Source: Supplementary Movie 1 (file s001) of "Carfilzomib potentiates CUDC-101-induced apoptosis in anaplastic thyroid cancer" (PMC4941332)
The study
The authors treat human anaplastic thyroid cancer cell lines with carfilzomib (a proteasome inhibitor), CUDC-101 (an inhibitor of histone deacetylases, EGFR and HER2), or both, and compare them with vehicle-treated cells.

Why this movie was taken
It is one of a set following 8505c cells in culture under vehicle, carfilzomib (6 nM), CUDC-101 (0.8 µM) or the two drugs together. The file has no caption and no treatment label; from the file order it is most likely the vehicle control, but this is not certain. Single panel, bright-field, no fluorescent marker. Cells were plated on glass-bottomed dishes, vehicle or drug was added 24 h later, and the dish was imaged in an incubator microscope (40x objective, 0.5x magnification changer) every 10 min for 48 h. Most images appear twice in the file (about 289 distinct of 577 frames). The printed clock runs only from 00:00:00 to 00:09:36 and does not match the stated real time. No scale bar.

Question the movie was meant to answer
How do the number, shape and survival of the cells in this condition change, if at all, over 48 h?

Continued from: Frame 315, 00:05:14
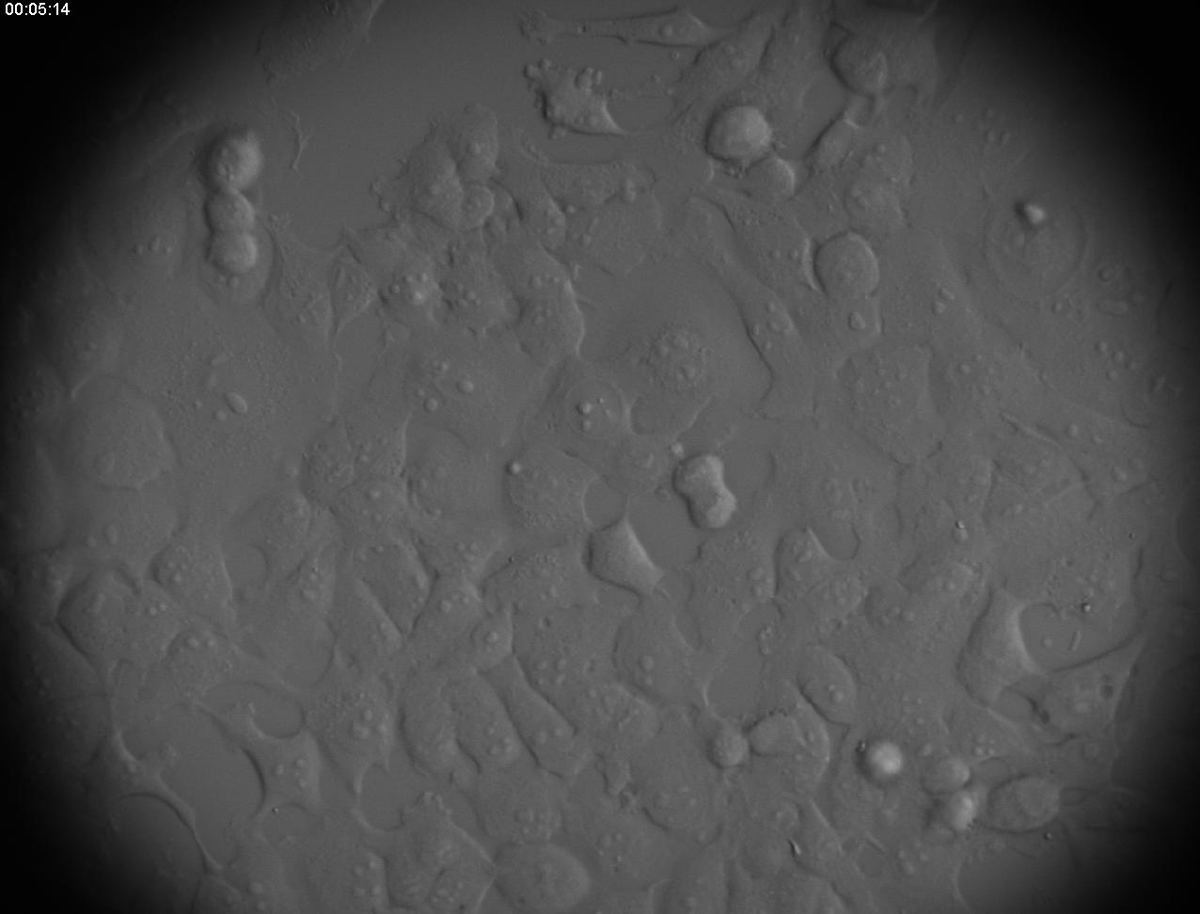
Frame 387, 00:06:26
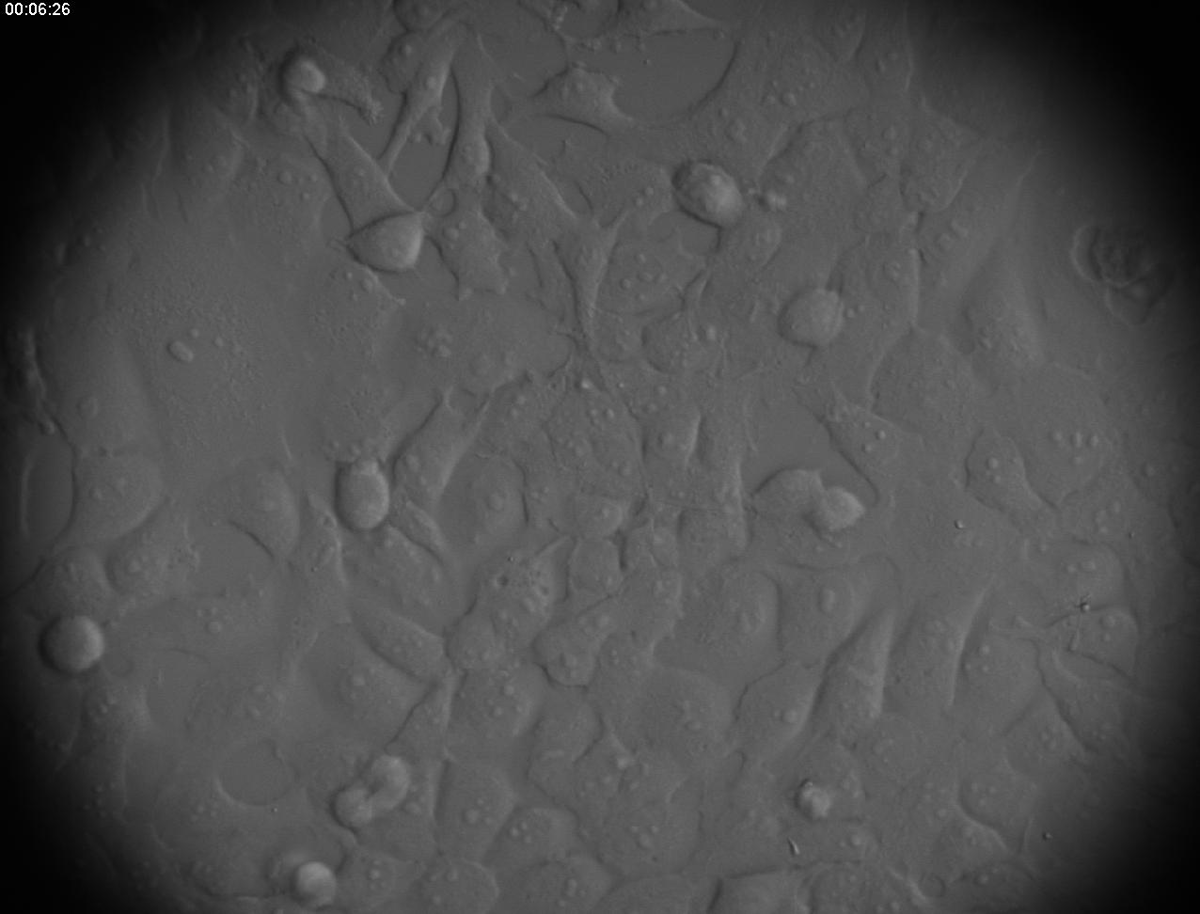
The culture is still proliferating at about 32 h, and very large cells keep dividing. Above the centre, a broad, thin cell with many nucleoli, plausibly polyploid, rounds into a giant sphere and exposes bare glass; about an hour later two large bodies stand side by side, and these soon flatten. At the top edge, another large cell rounds and splits too. Large size therefore does not prevent cleavage, though some large cells fail. Neighbours and probably the daughters close the gap within about two more hours. The waisted cell also finishes, flattening within an hour, and a rounded lower-left cell becomes a pair in the last hour.

Cells now occupy much of the upper-left glass, many stretched into tapering shapes, consistent with migration and tension.

Some cells fare worse. The round cell near the top has stayed unsplit for about 10 h and now looks lumpy; because it kept visible nucleoli, weak attachment or slow decline fits better than mitotic arrest. The loose refractile cell at lower right, probably the persistent round one, has shrunk and become irregular, so it may finally be dying. Such losses remain few.

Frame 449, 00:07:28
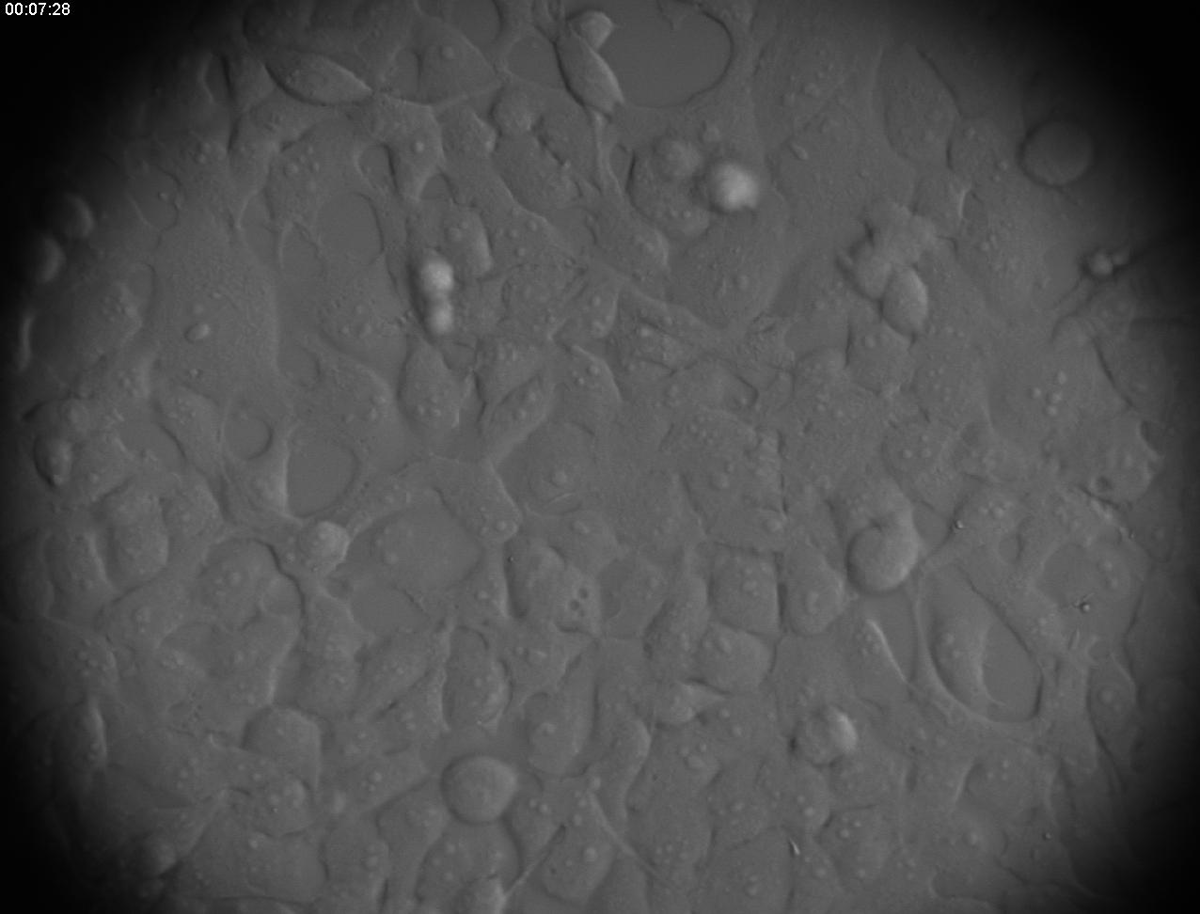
The sheet keeps packing with new cells through about 37 h, so confluence has not yet shut down cycling. At least seven divisions occur in roughly 5 h. Near the top, a tapered migrating cell becomes a pair that flattens within about an hour; its rounded neighbour splits after about 1.5 h. Two very large cells also divide. One at the upper right edge splits in two about 50 min after rounding. A broad cell at upper left rounds, shows a probable chromosome band, then becomes three linked bodies that flatten within about an hour, suggesting another tripolar spindle.

Other cells stall. The lumpy round cell near the top, unsplit for about 15 h, now lies above the focal plane, so it has probably lost most adhesion. A cell to its left, rounded for about 4 h, ends as two bright raised lobes: late division on top of the sheet, or extrusion. Another at upper right has been round for nearly 6 h.

The loose lower right cell shrinks to a remnant that sinks onto or into a neighbour, perhaps engulfed. That neighbour then rounds, shows a midline band and splits, so the lobes now there are probably its daughters.

Concave edges still frame gaps, notably at the right, so contraction keeps opening the crowded sheet.

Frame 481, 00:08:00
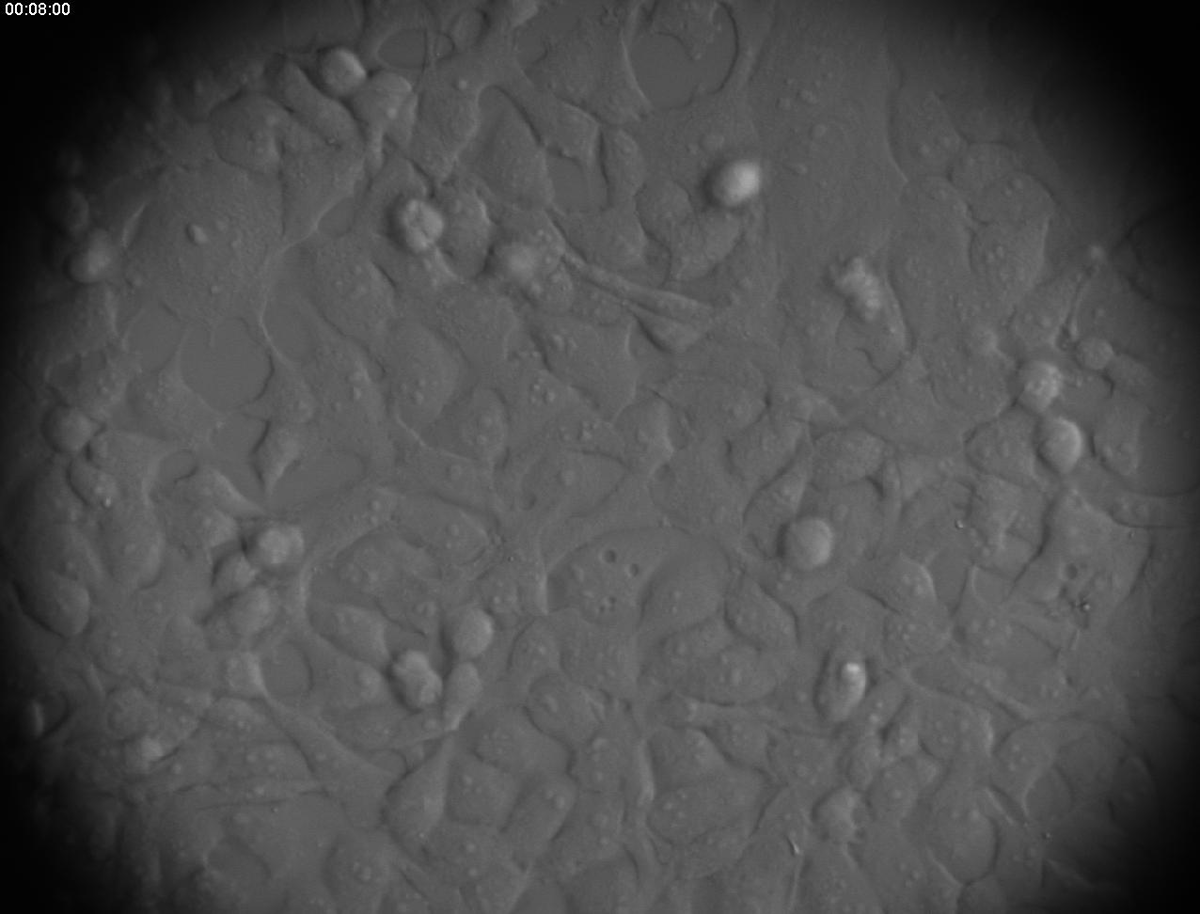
Division and death now run side by side in the crowded sheet at about 40 h. At least five cells divide over roughly 2.7 h. A sphere near the centre splits within about 25 min and its daughters have flattened about 25 min later, while a left-hand cell gives tapered, respreading daughters. Two cells toward the right carry a midline band, probably a metaphase plate, just before each becomes a pair, so anaphase and cytokinesis still work at high density.

Death is becoming easier to see. At upper right, the cell that had been round for about 7 h shrinks, blebs within about 25 min and becomes a knobbly remnant, suggesting apoptosis after long arrest or lost adhesion; nothing here shows which. The two bright lobes near the top stay raised and begin to fold together, so death and slow recovery both remain possible. Their neighbour contracts through a beaded surface into a similar body, which is already fading into the sheet. At lower right, one side of the raised pair flattens while a bright part condenses into a small cap, either a dying daughter or the earlier remnant.

Crowding, depleted medium or failed mitosis could contribute; these losses alone cannot identify the treatment.

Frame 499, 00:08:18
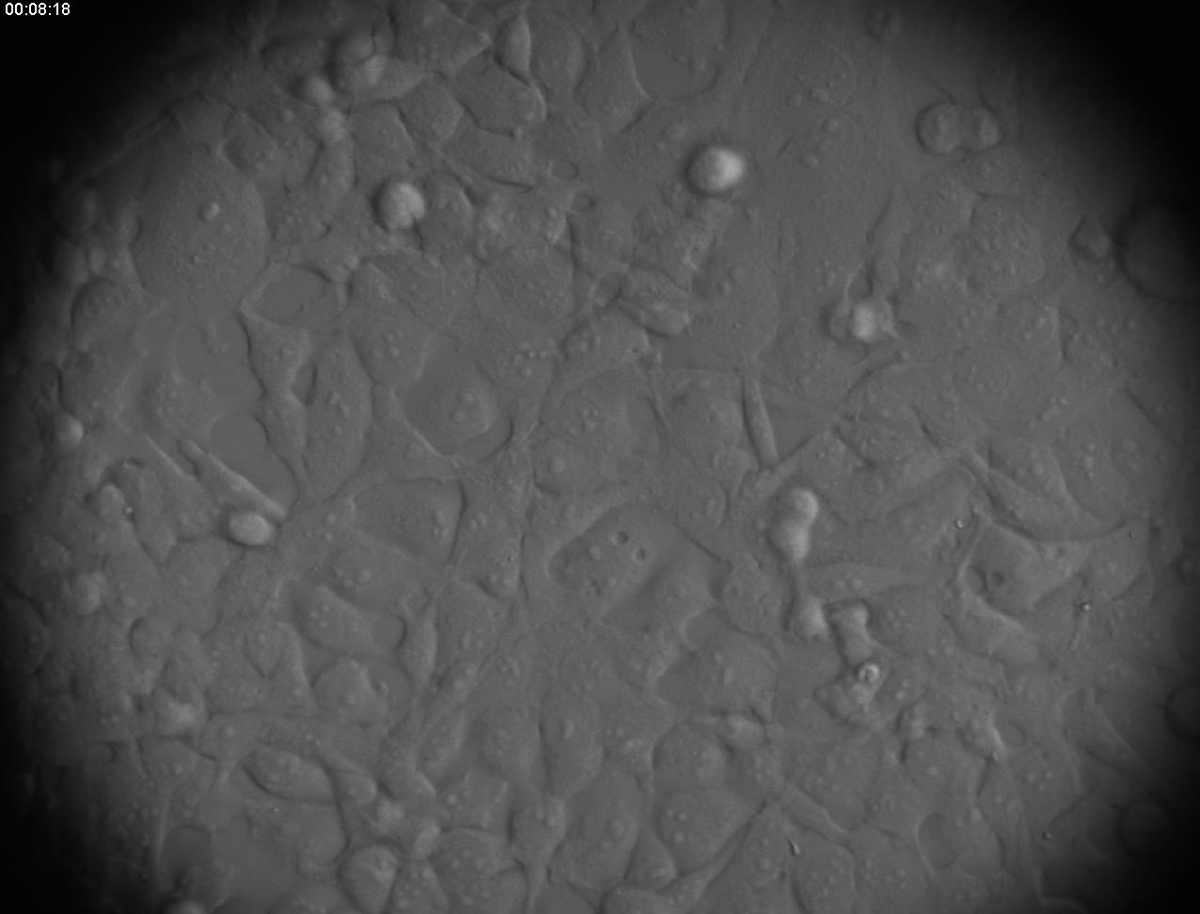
At about 41.5 h, most dividing cells still complete mitosis and reattach quickly, while a minority are slow to respread. Over roughly 1.5 h at least three cells divide. Right of centre, a compact cell becomes a pair within about 15 min, and its daughters are nearly flat 30 min later. A pair at upper left flattens similarly, and a cell beside the shrinking lower right body splits into daughters already stretching onto the sheet. Cytokinesis and adhesion recovery therefore persist despite crowding.

The round cell just below the first pair becomes two-lobed within 15 min, then stays raised for over an hour, now trailing a tether. Delayed respreading after division or early death are both possible. Near the top, the two bright lobes fold into one lumpy ball, while the beaded neighbour sinks into the sheet, leaving only a small bright remnant, so it may have respread or been covered.

The knobbly upper right remnant persists, now framed by a contracted cell margin; a neighbour may be pulling beneath it or engulfing it. The bright lower right body ends as a small ring-like remnant, strengthening the case for death. Losses remain scattered within a proliferating sheet.

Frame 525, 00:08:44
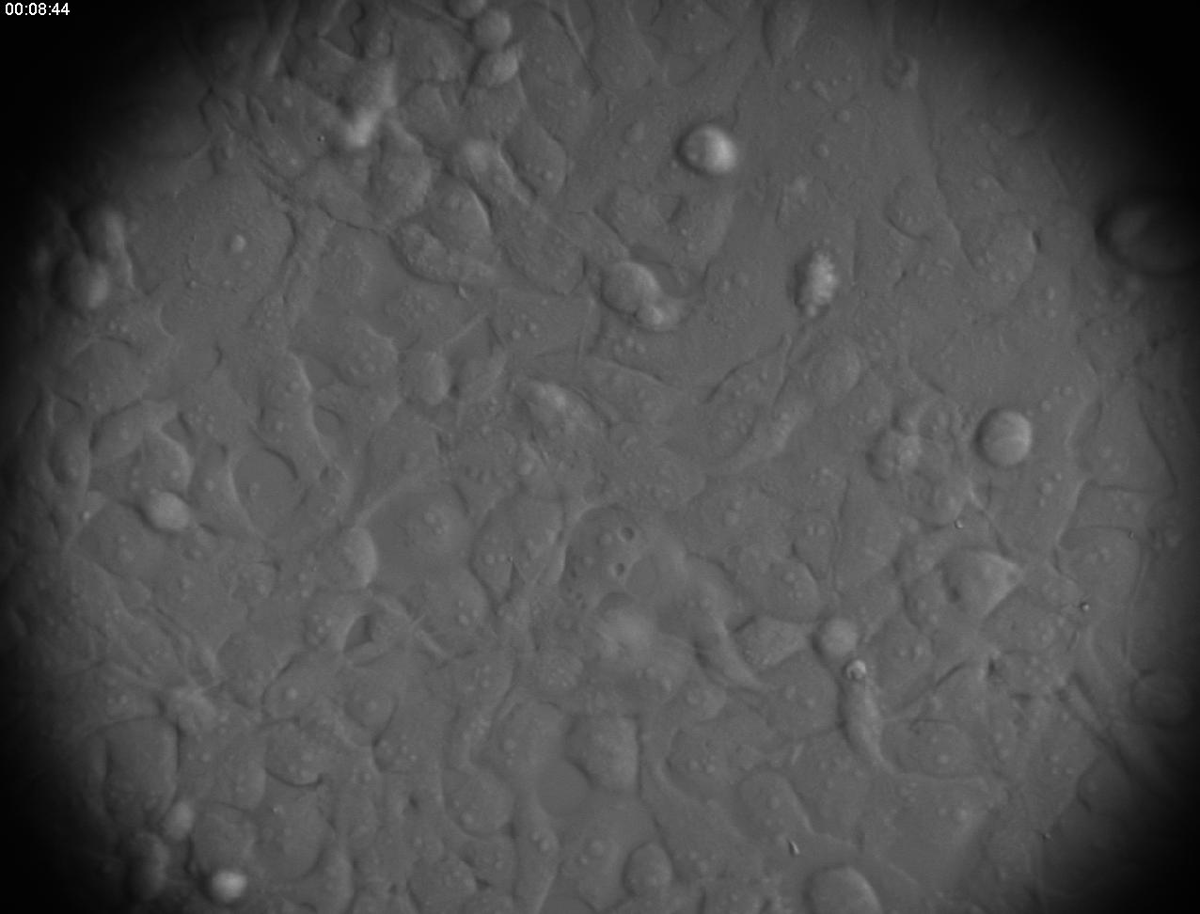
The sheet is still producing cells at about 43.5 h, and the interval settles two doubtful cells in favour of survival. The lumpy two-lobed cell right of centre sinks back into the monolayer within about an hour, so delayed respreading after division fits better than early death. Near the top, the two raised lobes, by now folded into one ball, flatten over about 30 min into a cell with clear nucleoli. That cell recovers after nearly 10 h of rounding, so prolonged rounding here does not by itself mean death.

Three other divisions are clear over about 2.2 h. A pair at upper right flattens within about 50 min. A left-hand cell rounds into an oval, splits within about 20 min and respreads. Right of the vacuolated central cell, a flat cell rounds for roughly 40 min before splitting, and its daughters flatten within about 25 min. Toward the right margin, a sphere with a midline band, probably a metaphase plate, remains unsplit after about 1.5 h, so its mitosis may be slow.

The knobbly upper right remnant persists, shifted clear of the cell margin that framed it, which weakens the engulfment idea.

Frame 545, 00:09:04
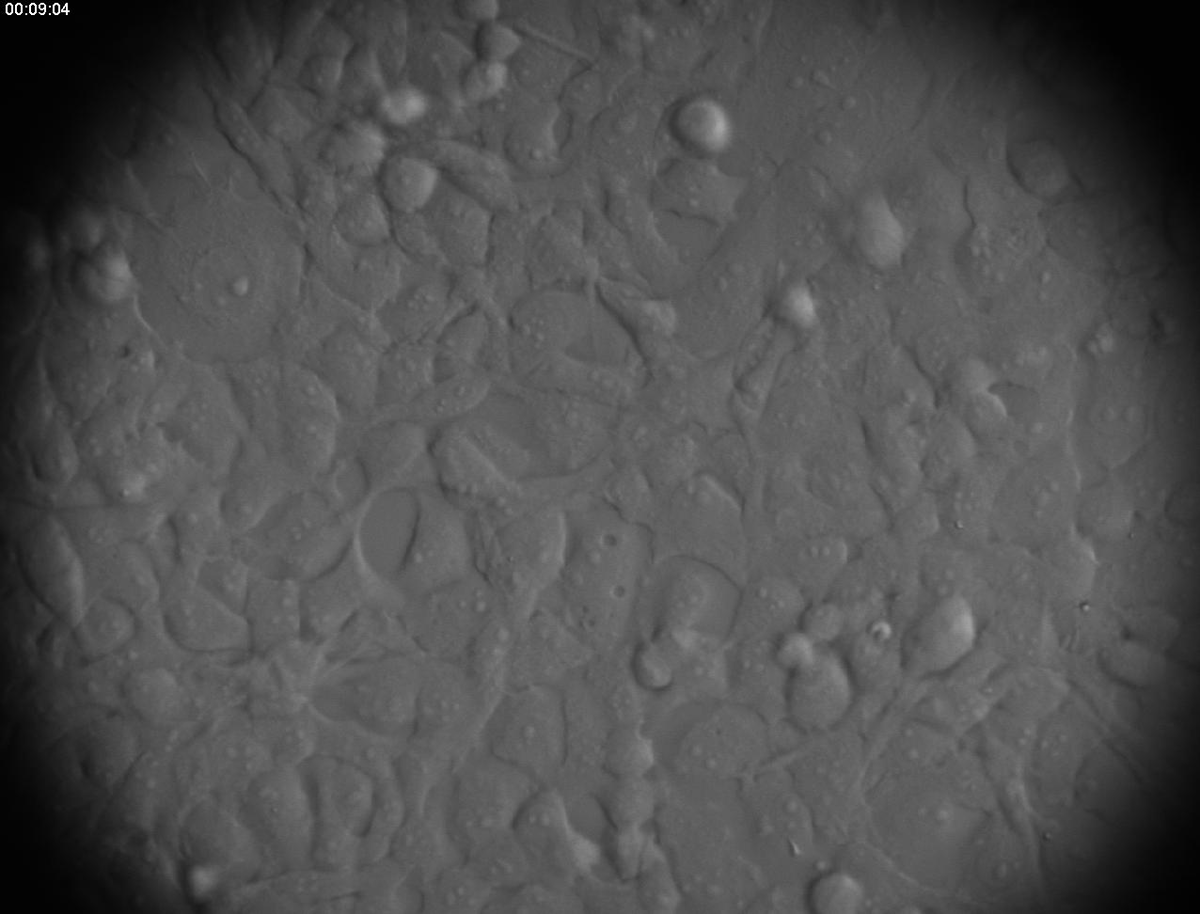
At about 45 h, cells are still completing mitosis quickly despite the crowding: at least four divide in roughly 1.7 h. The slow sphere toward the right margin, with its midline band, splits within about 15 min, supporting a metaphase plate and a delayed but successful mitosis; its daughters stay rounded for about an hour before sinking down. Others recover faster. Below the knobbly remnant, a flat cell becomes a pair within about 20 min that flattens about 30 min later. Near the vacuolated cell, a sphere splits into two blocky daughters within 15 min and has largely respread 20 min later. A lower central cell also divides.

The round cell near the top, held above the sheet, has now been round for about 23 h without splitting or breaking up, far beyond any mitosis seen here, so weak attachment or slow decline is likely. Beside the shrunken ring-like body, a contracted cell becomes a lobed cluster: slow respreading after division or blebbing. The knobbly remnant becomes smaller and smoother, consistent with continuing breakdown. Tension reopens an oval gap left of the vacuolated cell, framed by a concave margin.

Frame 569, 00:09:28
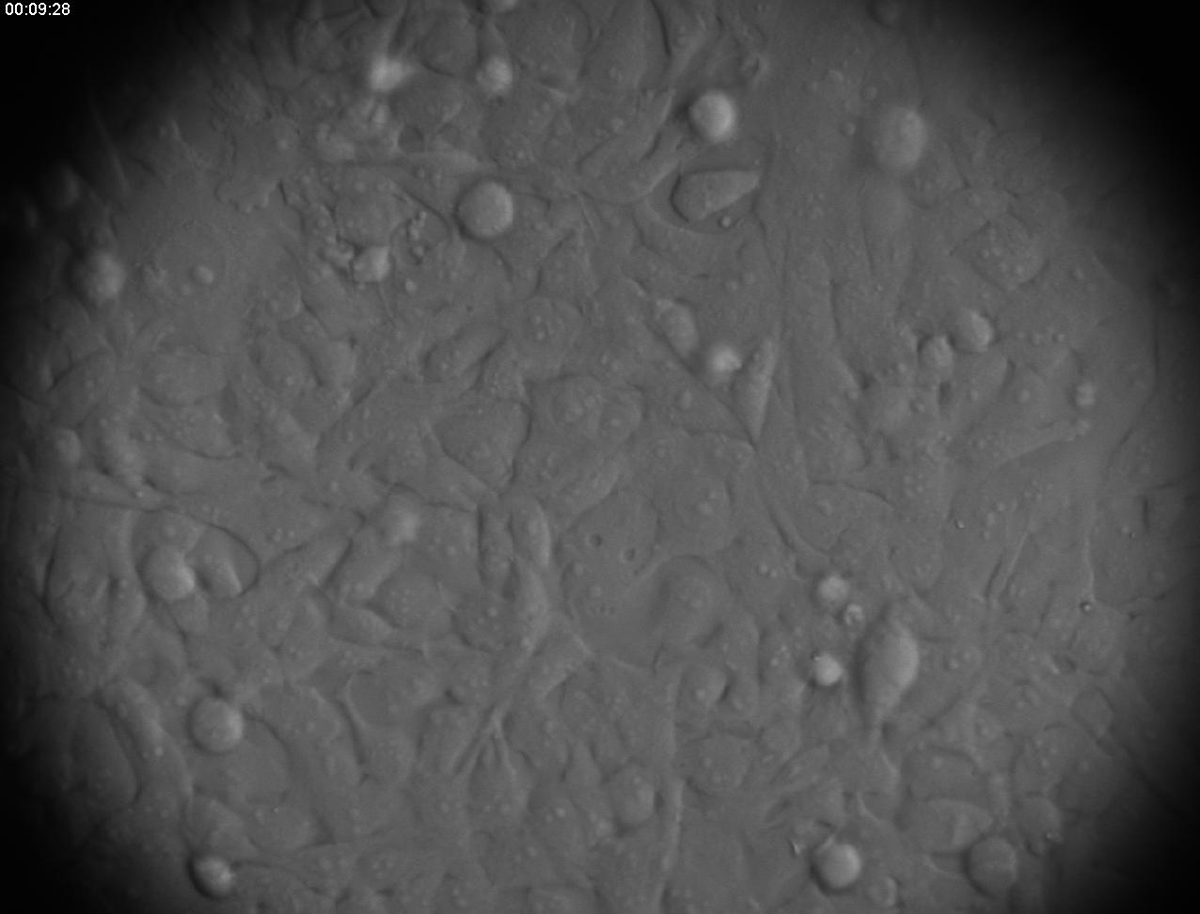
At about 47 h the culture is still expanding, with completed divisions outnumbering visible deaths. At least four cells divide over roughly 2 h. Left of centre, an oval cell becomes a pair that is flattening 20 min later, and a lower right pair sinks into the sheet about as fast. On the left and near the right margin, rounded cells become fresh pairs in the last 20 min, so anaphase and cytokinesis still work in the crowd.

Other rounded cells stall for different lengths of time. The one near the top has been round for about 25 h, which fits lost adhesion or slow decline, not mitosis. One at upper left has been round for about 1.5 h, so slow mitosis, arrest or weak adhesion all remain possible. Beside it, a lumpy cell breaks into scattered beads, probably apoptosis. The lobed cluster by the ring-like body thins, leaving two small bright bodies, which now favours partial breakdown over respreading.

Cells close the oval gap by the vacuolated cell within about 40 min. Sustained growth to near confluence with scattered losses fits vehicle, without proving it.

